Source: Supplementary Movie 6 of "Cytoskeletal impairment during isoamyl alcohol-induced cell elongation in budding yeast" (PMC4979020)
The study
The authors grow haploid Saccharomyces cerevisiae with or without IAA, a fusel alcohol already known to induce filamentous growth, and examine microtubules, actin and the proteins that link them.

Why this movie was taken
It is one of a pair following Kar9, with and without IAA. Kar9 is a protein that, with Bim1 and the myosin Myo2, connects cytoplasmic microtubules to actin. The strain is EY0986/GFP-Kar9; the fluorescent signal reports GFP-Kar9. Cells were on YPD agar with or without 1% IAA; treated cells had also been in 0.5% IAA in liquid culture for 16 h beforehand. Which condition this file shows is unsure: the supplement lists Movie 6 as without IAA, but the main text cites it when discussing IAA-treated cells. Single small greyscale panel, one image every 2 min, with a printed clock running from -4 to 176 min (91 frames). What time zero marks is not stated. No scale is given for the movie.

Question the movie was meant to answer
Where is GFP-Kar9 in the cell, and how does its position change over time as a bud grows?

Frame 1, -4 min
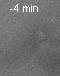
A budding yeast cell must place its mitotic spindle across the bud neck before it divides, so that mother and bud each receive a nucleus. Work in ordinary yeast shows how Kar9 helps: it binds Bim1 on cytoplasmic microtubules growing from the spindle pole body, the microtubule-organising centre in the nuclear envelope, and also binds the myosin Myo2. Myo2 walks along actin cables toward the growing bud, pulling the microtubule tip and orienting the nucleus and spindle. In those cells, Kar9 sits mainly on microtubules from one pole, the one directed to the bud, so GFP-Kar9 typically appears as one or a few small moving dots. Isoamyl alcohol drives filamentous growth, and the study asks whether this linkage still follows the bud; whether this cell was treated is unresolved.

At -4 min, GFP-Kar9 has no definite focus. A weak, diffuse patch, barely above the mottling, lies inside a long dark body that is probably one elongated yeast cell, with a separate dark body, probably a neighbour, beside it. The grain hides any sharp cell outline, and no bud can be made out. Kar9 may be dispersed or scarce at this moment, since it is known to be a low-abundance protein, or its dot may be out of focus. The frame cannot establish cell-cycle stage or that Kar9 is absent, and serves only as a baseline.

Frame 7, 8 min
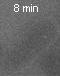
GFP-Kar9 has probably begun to gather into a detectable focus. A faint spot emerges at 2 min and recurs in the same small area through 8 min, which random noise would be unlikely to do. At 4 and 6 min the signal extends into a short row with brightness at both ends, then only one weak spot remains.

In ordinary yeast, Kar9 rides on Bim1 at growing microtubule tips and can also mark the spindle pole body, so the row could be Kar9 at both places or along one short cytoplasmic microtubule. The later single spot would fit shortening or swinging of that microtubule, or part of it leaving focus. At this contrast, though, compression could produce some of the streak.

The focus stays local, with no sustained travel. Taken together, these images outline one elongated cell with rounded ends, roughly two and a half to three times as long as wide, and the focus lies inside it about a quarter of the cell's length from one end. No bud or neck is visible, so whether it points toward a growth site cannot be judged.

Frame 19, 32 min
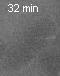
GFP-Kar9 now forms a definite focus that alternates between the cell's interior and its flank, probably on the end of a searching cytoplasmic microtubule. The compact spot at 16 min strengthens the earlier tentative reading of a real Kar9 cluster. It is missing at 18 min and weak at 20 min, then becomes far brighter at 22 and 26 min at nearly the same inner position. At 24 min a weaker signal joins it further out; at 28 min only a dimmer outer spot is clear, at the cell border; at 30 min the bright focus lies between the two, and at 32 min a faint streak spans that distance, about half the cell's width.

The inner signal could mark Kar9 near the spindle pole body and the outer one a microtubule's growing end meeting the cortex. A single cluster moving out and back, or a microtubule swinging through focus, could also fit. Such microtubules change within seconds in ordinary yeast, so 2 min sampling cannot separate growth, shrinkage and Myo2 transport.

A separate signal flickers at the field's edge, outside this cell, at 10, 22 and 24 min and probably belongs to a neighbour. No bud is identifiable at the cell border, so the outer site's identity remains open.

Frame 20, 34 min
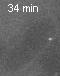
GFP-Kar9 is now concentrated in one compact focus, where 2 min earlier it was a faint streak. The spot is far brighter than the streak and lies within its span, slightly to one side, so this looks like the same Kar9 population regathered rather than a new site, and it has not travelled further outward.

Probably Kar9 is now clustered with Bim1 at a single microtubule tip, or a shortened microtubule has brought its tip back close to the spindle pole body, merging two signals into one. A microtubule turning end-on, or the cluster returning to focus, would also brighten and compact the spot, so the change need not mean that more Kar9 was recruited.

The single focus is what one-sided Kar9 loading would give in ordinary yeast, but a single dot cannot show which pole carries it. With no bud or neck visible, its direction relative to growth is still unknown.

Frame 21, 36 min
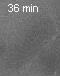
The compact Kar9 focus did not last: within 2 min GFP-Kar9 has gone from one sharp spot to a faint, slightly elongated smear a short way outward, at the cell's border. Most probably the microtubule carrying the cluster swung or lengthened toward the cell's flank and tilted out of the focal plane, leaving only a blurred trace. In ordinary yeast, Kar9-bearing microtubule tips search the cytoplasm within seconds, so such a change between images is easily fast enough.

Kar9 could instead have spread along the microtubule or into the cytoplasm, where so scarce a protein would sink below detection. Shrinkage alone need not cause this, because in ordinary yeast a Kar9 cluster normally stays on both growing and shrinking tips (PMC9859758). Bleaching alone is less likely, because the signal has faded and recovered before, with bright foci at 22, 26, 30 and 34 min separated by dimmer ones. The dim smears at 28, 32 and 36 min all reach the same border region, which suggests repeated excursions to one place.

A faint second signal at the field's edge lies outside this cell, so it does not show delivery of Kar9 to a bud.

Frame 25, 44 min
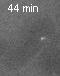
GFP-Kar9 is still clustered and shuttles over a short path, probably on the end of a cytoplasmic microtubule that repeatedly reaches out to the cell's flank and draws back. A compact focus is back at 38 min, set inward of the 36 min smear. It shifts slightly outward at 40 min, and at 42 min is fainter and elongated close to where that smear lay, against the cell border. By 44 min it is bright again, further inward than at 38 min by about a quarter of the cell's width, with a weak tail pointing back outward.

Growth or Myo2 transport followed by shrinkage would produce this, but so would swinging, or movement of the nucleus and its spindle pole body. The tail could be Kar9 along the microtubule. Dimming at the outer position suggests the cluster tilts out of focus or spreads where it meets the cortex.

The oblique line is the border of this elongated cell, and the outer position lies on it. The flank shows no bud or neck there, so the cluster's direction relative to growth remains unknown. A weak signal beyond the border, near the field's edge, recurs at 38, 42 and 44 min.

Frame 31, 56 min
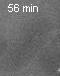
GFP-Kar9 in a neighbouring cell now becomes bright while the cluster in the elongated cell fades from view. At 46 min the elongated cell's focus is weak and stretched as the distant spot strengthens; at 48 min both are compact, the distant one brighter. Because they coexist, the second cannot simply be the first cluster relocated, and it is not new: weak signal has flickered there since 10 min.

The distant cluster lies across the elongated cell's border, within or at the rim of a separate dark body, and about three times farther away than the first cluster's usual excursions. It is therefore most simply Kar9 in a second cell, so the pair says nothing about loading at two poles of one spindle. Whether the two cells are still attached cannot be seen, and no neck joins them across the border.

From 50 min the elongated cell shows no focus, through dispersal, loss of Kar9 or defocus. The neighbour's cluster moves to the field's edge at 50 min, is missing at 52 and 54 min, and returns near the same place at 56 min, probably by wandering out of view or focus, so its absence need not mean disassembly.

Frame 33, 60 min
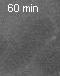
GFP-Kar9 is clustered again in the elongated cell, while the neighbour's cluster nearly drops out of view. A compact focus appears at 58 min at its usual place, about a quarter of the cell's length from one end. By 60 min only a dimmer, oblique smear remains, displaced outward onto the cell border. This repeats the bright-then-smeared sequence at 34 to 36 min, so it is probably a Kar9-bearing microtubule tip swinging, growing or tilting out of focus where it reaches the cortex, with some Kar9 perhaps spread along the microtubule.

The gap after 50 min was therefore temporary rather than lasting disassembly. The return to the same region of the same cell favours the original cluster having dispersed briefly or left focus, although a new cluster forming there would look alike. Two clusters in two cells, each entering and leaving focus, explain the alternation; one cluster crossing between the sites would have to pass the cell border.

No bud or neck is visible, so the site cannot be assigned to mother or bud.

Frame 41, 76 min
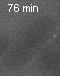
GFP-Kar9 now stays clustered in two cells at once, each focus moving only within its own small territory. Both are visible together at 62, 64 and 68 to 74 min, on opposite sides of the elongated cell's border, which supports two separate clusters. The neighbour's focus disappears at 66 and 76 min but returns near the same place after the first loss, so it probably drifts in and out of focus or view.

The elongated cell's cluster shuttles rather than advances. It draws back from 62 to 64 min, when it is weak and tailed, moves out toward the border by 68 to 70 min, draws back again at 72 min, and lies furthest out, dimmer, at 76 min. Probably its microtubule alternately shortens and extends or is pulled by Myo2, although pivoting or nuclear movement would look similar. In ordinary yeast such microtubules pivot about the spindle pole body, largely through the Kar9 pathway, and this is proposed to help their search for cortical sites (PMC3983083).

The outer end of each excursion again lies at the cell's flank near the same rounded end. Without a visible bud, the outward move cannot be called bud-directed.

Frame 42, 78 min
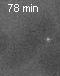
GFP-Kar9 is drawn back from its furthest outward position and is again concentrated in one compact, much brighter focus. The dim, diffuse spot at 76 min, near the cell border, is gone, and the new one lies inward by about a third of the cell's width. This is most simply the same cluster, returning as it did at 62 to 66 min. Probably its cytoplasmic microtubule shortened with Kar9 still held near the tip by Bim1, or it pivoted back towards the focal plane. Movement of the nucleus carrying its spindle pole body would look similar.

The cluster has repeatedly looked weaker when furthest out, so the brightening could be better focus rather than newly recruited Kar9. The quick return argues against stable capture at the outer site, although 2 min sampling could miss brief contact with the cortex.

The distant focus is still not seen. No bud or neck is visible, so this retreat cannot be read as movement away from a bud.

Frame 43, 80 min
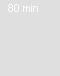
The state of Kar9 cannot be read at 80 min, because the whole field is evenly bright and any GFP-Kar9 focus, and even the faint mottling, is swamped. This is almost certainly stray or transmitted light, or a display or exposure fault. A real burst of GFP-Kar9 would be confined to cells and would leave their outlines and the darker surroundings visible, and so scarce a protein could not fill the field within 2 min.

The loss of the inner focus is therefore not evidence that Kar9 left its microtubule, nor can its retreat at 78 min be followed further. Kar9-bearing microtubules in ordinary yeast can grow, shrink and swing several times in such a gap, so a focus seen next near the same place would probably, but not certainly, be the same cluster. If extra light did reach the cells, later dimming could partly reflect bleaching.

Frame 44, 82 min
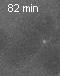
GFP-Kar9 is still held in one compact focus at 82 min, so the flooded image at 80 min hid the cluster and was not a lasting loss of Kar9. The uniform brightness has gone within one 2 min interval, which supports the earlier view that it was stray light or a display fault. If extra light did reach the cells, it did not bleach the GFP beyond detection.

The focus lies inside the elongated cell, a little further from the border than at 78 min, so it is most simply the same cluster, with Kar9 probably still bound through Bim1 near a cytoplasmic microtubule tip or at the spindle pole body. Its round shape, with no clear tail, gives no sign of Kar9 spread along a microtubule, though one pointing end-on would look the same. Because the 80 min position is missing, the cluster could have made an excursion and returned unseen.

The neighbour's cluster is at most partly in view, as brightness cut off by the field's edge. With no bud or neck in sight, the focus in the elongated cell cannot be placed in mother or bud.

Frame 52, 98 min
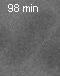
GFP-Kar9 is no longer detectably clustered at its usual place in the elongated cell: the bright focus at 82 min is gone by 84 min and is not recognisable there in any image to 98 min. It vanishes within one interval rather than fading gradually. Brief defocus of a swinging tip becomes less likely as the gap lengthens, and the cell border keeps its contrast, so dispersal or reduced Kar9 is a real possibility. In ordinary yeast, Kar9 is regulated through the cell cycle and dynein takes over much of spindle positioning in anaphase, but no spindle is visible here to test that. Ordinary clusters usually stay on shrinking tips (PMC9859758), so shrinkage alone is a weak explanation.

A compact spot appears once, at 94 min, near mid-length of the same cell close to its flank. It could be Kar9 on a microtubule reaching the other half of the cell, but a single image cannot exclude a detector event.

The neighbour's cluster persists longer: it is at the field's edge at 84 min, doubtful at 92 min, clear at 96 min and lost at 98 min. General bleaching therefore cannot alone explain the loss. The cells have begun to drift together across the field, so its small shifts need not be microtubule searching.

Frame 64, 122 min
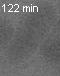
GFP-Kar9 stays undetected in the elongated cell until 118 min, then returns briefly near its original place. No focus is seen there from 98 to 116 min, apart from a doubtful speck on the border at 110 min. At 118 min a faint spot appears inside the cell near its usual site, and at 120 min it is compact and clear nearby, before being lost at 122 min. Two successive images make noise unlikely, so some Kar9 can still gather, probably with Bim1 at a microtubule tip or near the spindle pole body.

The neighbour keeps its own Kar9 cluster through part of this gap: it is weak at the field's edge at 108 min and bright at 112 min. Bleaching of the whole field therefore cannot explain the silence in the elongated cell. The cell border stays as distinct as before, which argues against gross loss of focus, so temporary dispersal or reduced clustering of Kar9 is a reasonable guess, though a cluster lying just above or below the focal plane remains possible.

The oblique border keeps its shape while all the cells drift together, so its change of place is not growth. No bud can be identified.

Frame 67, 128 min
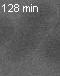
GFP-Kar9 is still clustered in the neighbouring cell, where one compact spot appears at the field's edge at 126 min, well across the oblique border from the elongated cell. Allowing for the common drift of the cells, it lies where that cluster was at 112 min. It is absent at 124 min and gone again by 128 min, which fits a Kar9-bearing microtubule tip swinging in and out of focus or view. Its recovery makes cumulative bleaching an unlikely cause of the earlier losses in this cell.

The elongated cell has no convincing focus after its brief one at 120 min. A tiny point at 128 min is barely above noise, so Kar9 there may again be dispersed, reduced or out of focus. The two cells differ at the same moment, which suggests that each cluster comes and goes on its own rather than with the imaging of the whole field.

The border is faintly visible again at 126 min, with no measurable growth and no identifiable bud.

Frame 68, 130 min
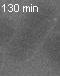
GFP-Kar9 may be clustering again in the elongated cell. At 130 min a faint, compact spot, with a still weaker one beside it, lies close to the oblique border where nothing convincing stood out at 128 min. This is not the cluster seen at 126 min, which lay far away in the neighbouring cell. Allowing for the drift of the cells, the new spot falls near the outer end of the path that the elongated cell's cluster followed until 82 min, and close to the place of the brief focus at 120 min.

A little Kar9 may therefore be held through Bim1 near a microtubule tip that has reached the flank. The pair might also mark Kar9 at a tip and at the spindle pole body, but the weaker spot is barely above the mottling, so noise remains possible for it.

The tiny point at 128 min is no longer recognisable where it was, which favours noise over a stable Kar9 site. Without sustained clustering or an identifiable bud, this interval gives no evidence that Kar9 is following growth.

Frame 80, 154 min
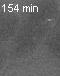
GFP-Kar9 has rebuilt a clear focus in the elongated cell, in the same part of the cell that held it until 82 min, and it again moves back and forth over a short path. The cluster lies inside the cell at 134 and 136 min, is bright at 140 min, is weak against the border at 144 min, and is back inside at 146 and 148 min. At 154 min it is bright and elongated, with a weak tail toward the border. Measured from the cell's opposite end, the site is where it was before, within about a tenth of the cell's width or two, so this is probably the original system recovered. Probably Bim1 holds Kar9 near a cytoplasmic microtubule tip that swings, grows and shortens, though nuclear movement could add to the shift.

No clear focus is present at 138, 142 or 150 min. These gaps last only one image, so a tip leaving the focal plane explains them better than repeated disassembly, although the border's contrast does not change consistently with them. The recovery rules out permanent bleaching.

The neighbour's cluster is not seen here. Kar9 makes no lasting one-way advance, and with no bud visible, its target stays unknown.

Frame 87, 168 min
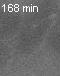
GFP-Kar9 now gathers at two places in the same elongated cell. At 156 min a small focus appears nearer the cell's middle while the recovered one near the end is missing. At 158 min only the end focus shows, compact and bright; by 160 min both are present, which argues against one cluster simply shuttling between them. The mid-cell focus is faint but in place at 162 min and again at 168 min, when the end focus is also weakly visible. Repeated return to one spot makes noise unlikely.

The two lie about a third of the cell's length apart, roughly one cell width, with no border between them. They could be Kar9 on microtubules from both spindle poles, or at a spindle pole body and a distant microtubule tip. Loading at both poles is not exotic: in ordinary yeast some spindles carry Kar9 on both poles or fluctuate between one and two (PMC7895971). No spindle is marked here to decide.

The end focus reaches the border at 160 min and is stretched at 160 and 164 min, probably as Kar9 spreads along a microtubule or its tip swings during the exposure, then is barely detectable at 166 min. No bud is identifiable.

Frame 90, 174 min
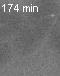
GFP-Kar9 is gathered into one steady focus near the end of the elongated cell, while the mid-cell population slips to the limit of detection. The end cluster, weak at 168 min, is compact by 170 min, brightest at 172 min, then dimmer and stretched sideways at 174 min. It shifts by only about one spot width in total, with a slight net drift toward the border. Kar9 is therefore probably held through Bim1 at a microtubule tip that is briefly near the cortex, or close to the spindle pole body, rather than being carried far by Myo2. The late stretching could be Kar9 spreading along a microtubule or a tip swinging during the exposure.

At the mid-cell site a faint oblique streak remains at 170 min, but nothing is convincing at 172 or 174 min, so Kar9 there may be dispersed, reduced or defocused. Detectable Kar9 is thus on one side again, as in the usual one-sided pattern, though the other cluster has blinked before. No bud is visible, so the small drift cannot be called bud-directed.

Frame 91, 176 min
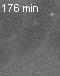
GFP-Kar9 ends the movie clustered near one end of the elongated cell, regathered into a compact, brighter focus after the sideways stretch at 174 min. It has moved by less than a spot width, so Kar9 probably stayed bound through Bim1 to the same microtubule tip or spindle pole body. The stretch was then more likely a tip swinging during the exposure, or brief spreading along the microtubule, than Kar9 coming off. Better focus could also explain the brightening, so new recruitment is not shown.

A fainter, diffuse patch has returned at the mid-cell site seen at 156 to 168 min. It is weak, but its repeated position makes it probably Kar9 again, so both sites may still be loaded.

Over the whole movie, Kar9 in this cell forms small clusters that make short excursions to the flank, is rarely detected from 84 to 128 min, and then recovers in the same region, with no lasting one-way advance. The cell's elongated shape would fit IAA-induced filamentous growth, but shape alone does not settle the treatment. Because no bud was ever identifiable, these frames cannot show whether Kar9 follows bud growth.

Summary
Before division, a yeast cell must orient its nucleus and spindle toward the bud. In ordinary yeast, Kar9 binds Bim1 at cytoplasmic microtubule ends, and Myo2 pulls Kar9 along actin cables toward the growing bud. This movie shows GFP-Kar9 over a faint outline of one elongated cell, about two and a half to three times as long as wide, with neighbours beside it. Microtubules, actin, nucleus and bud cannot be identified.

In the elongated cell, Kar9 gathers weakly at 2–8 min, definitely at 16 min and brightly from 22 min. The cluster sits about a quarter of the cell's length from one end and makes short excursions, up to half a cell width, to the cell's flank and back until 82 min, with a gap at 50–56 min. The flooded 80 min image is uninformative. From 84 to 128 min a focus is seen there only at 118–120 min. It returns at 130–134 min in the same part of the cell and persists to 176 min, joined by a second, mid-cell focus at 156–168 and 176 min. A separate cluster, in a neighbouring cell, comes and goes from 10 to 126 min. From about 84 min all the cells drift together. Microtubule growth, shrinkage and swinging probably explain the excursions, but nuclear movement and defocus could contribute.

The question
Partly. GFP-Kar9 appears as one or two small foci per cell, sometimes elongated, rather than as a lasting line or cortical band. The main focus stays near one end of the elongated cell and reverses repeatedly, as at 26–44 and 72–82 min, without sustained advance; it barely shifts at 170–176 min.

How Kar9 moves relative to a growing bud is not answered. No bud or neck is identifiable, and the cell does not measurably lengthen in the first 80 min; later its upper end leaves the clear part of the field. In the companion Kar9 recording (Movie 5), by contrast, a rounded cell visibly acquires a bud. The elongated shape here would fit IAA treatment, but the condition stays unproven. Tip and spindle-pole locations are inferred.

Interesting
First, two Kar9 foci coexist inside one cell at 160 and 168 min, and probably 176 min, about a third of its length apart. They could load microtubules from both spindle poles, as some ordinary spindles do (PMC7895971), or mark a pole and a distant tip. The pairing is fairly sure; its meaning is not. A spindle-pole marker would distinguish these.

Second, the cluster is dim or elongated when it reaches the cell's flank, as at 28, 36, 60 and 76 min, and brighter when it draws back. The tip may tilt out of focus at the cortex, or Kar9 may spread along the microtubule. Confidence is moderate for the pattern, low for the cause. Imaging GFP-Kar9 with labelled tubulin every few seconds in z-stacks would test this.

Third, the focus in the elongated cell is seen in about four fifths of images from 12 to 82 min, a tenth from 84 to 126 min, and two thirds from 130 min. The neighbour keeps a cluster during part of the gap and the cell border stays equally distinct, so bleaching or gross defocus is unlikely. Cell-cycle control of Kar9 is a reasonable guess, with low to moderate confidence; a cluster just outside the focal plane is the alternative. Z-stacks, total GFP-Kar9 measurements and a spindle marker would test it, with and without IAA.

